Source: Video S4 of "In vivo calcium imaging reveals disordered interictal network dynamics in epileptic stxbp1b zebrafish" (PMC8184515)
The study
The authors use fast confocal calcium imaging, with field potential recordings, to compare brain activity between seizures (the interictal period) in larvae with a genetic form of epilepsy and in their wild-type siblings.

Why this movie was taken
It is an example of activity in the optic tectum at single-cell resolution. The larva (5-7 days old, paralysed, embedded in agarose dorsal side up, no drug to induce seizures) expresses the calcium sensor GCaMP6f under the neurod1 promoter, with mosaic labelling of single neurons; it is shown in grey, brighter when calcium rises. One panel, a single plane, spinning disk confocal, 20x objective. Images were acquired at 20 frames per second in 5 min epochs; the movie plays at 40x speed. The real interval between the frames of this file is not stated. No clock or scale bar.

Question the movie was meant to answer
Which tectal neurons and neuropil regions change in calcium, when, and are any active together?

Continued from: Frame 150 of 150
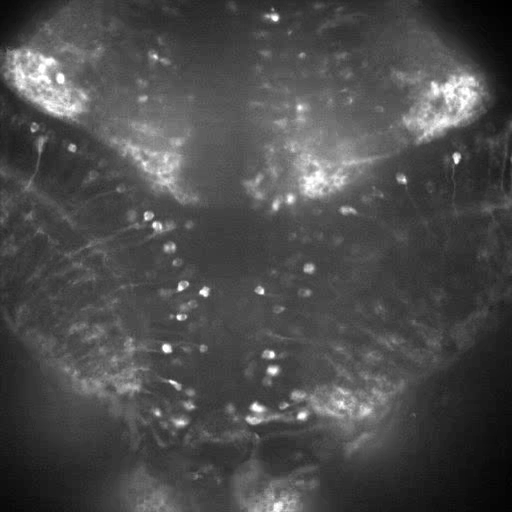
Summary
The tectum turns retinal input into orienting behaviour: periventricular neurons send processes into lateral neuropil, where they meet retinal axons and each other. GCaMP6f brightens as firing raises calcium. If the file spans one 5 min epoch, frames are about 2 s apart; the true interval is unstated.

The tectum was mostly quiet, broken by seven clear one-sided neuropil bursts. The first filled a caudolateral patch at frame 27 (about 52 s) and collapsed at 28, with a lateral focus fading by 31. Weaker single-frame events followed in lateral neuropil: on the other hemisphere at 49 and 54, and on the first hemisphere's margin at 58. A rostromedial patch fired at 73 (about 144 s), the outer margin of the first hemisphere at 91 (about 180 s) and a compact lateral patch on the other at 117 (about 232 s). A faint rise at 125 may be an eighth. Shared input or recurrent excitation probably recruited each group, and inhibition may have confined it.

The lateral cerebellar granule cell clusters fired on both sides together about eleven times (frames 5, 7–8, 12, 20–21, 28–31, 37, 40, 63–66, 115, 118 and 120), by about 4–15%. Most periventricular somata held steady throughout. Slow focal drift probably explains many forebrain changes.

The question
Largely, for neuropil. Tectal neuropil regions changed in brief local bursts at frames 27, 49, 54, 58, 73, 91 and 117, and neurites within each patch were active together. The bursts at 58 and 91 shared the same margin, and the one at 91 overlapped the first patch, so some neuropil is reused. A caudal-rim soma, its process and a few faint neighbours joined the first burst, the only case with clear somatic partners. No burst visibly recruited both tectal hemispheres, whereas the two lateral cerebellar clusters rose and fell in the same frames. No clear tectal burst shared a frame with a cerebellar event.

The movie cannot name most source cells, because labelling is mosaic and only one plane is seen. The glows at 49 and 58 are blurred, so their sources are probably outside the plane or field. Frames probably seconds apart hide firing order. The paper's companion movie of the same kind also shows local tectal events and bilateral cerebellar rises, so neither marks the genotype by itself.

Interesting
1. Six of seven tectal bursts lit neuropil without clear somatic partners. The signal may come from incoming axons or from dendrites of out-of-plane cells. The dissociation is clear, its source uncertain. In other work, spontaneous tectal assemblies persisted after the retinal input was removed (PMC6021757), so retinal drive is not required in general. Fast volumetric imaging with separately labelled retinal axons and tectal cells would locate the source here.

2. After the first burst, a lateral focus stayed bright until about frame 31 while the surrounding neuropil fell at 28; the strong burst at 91 left no such tail. These neurites may have taken in more calcium, cleared it slowly or kept firing. The lag is clear, the cause unknown. The original 20 Hz data with simultaneous voltage imaging could separate continued firing from slow clearance.

3. The lateral cerebellar clusters rose together repeatedly, mostly for one or two frames, in bouts at frames 5–40 and 115–120 with long gaps. The left–right match is clear; shared mossy fibre input is plausible but not seen. Rises came both before and after tectal bursts, so no fixed order links them. Imaging mossy fibres with granule cells, while recording motor nerve activity, would test the source.

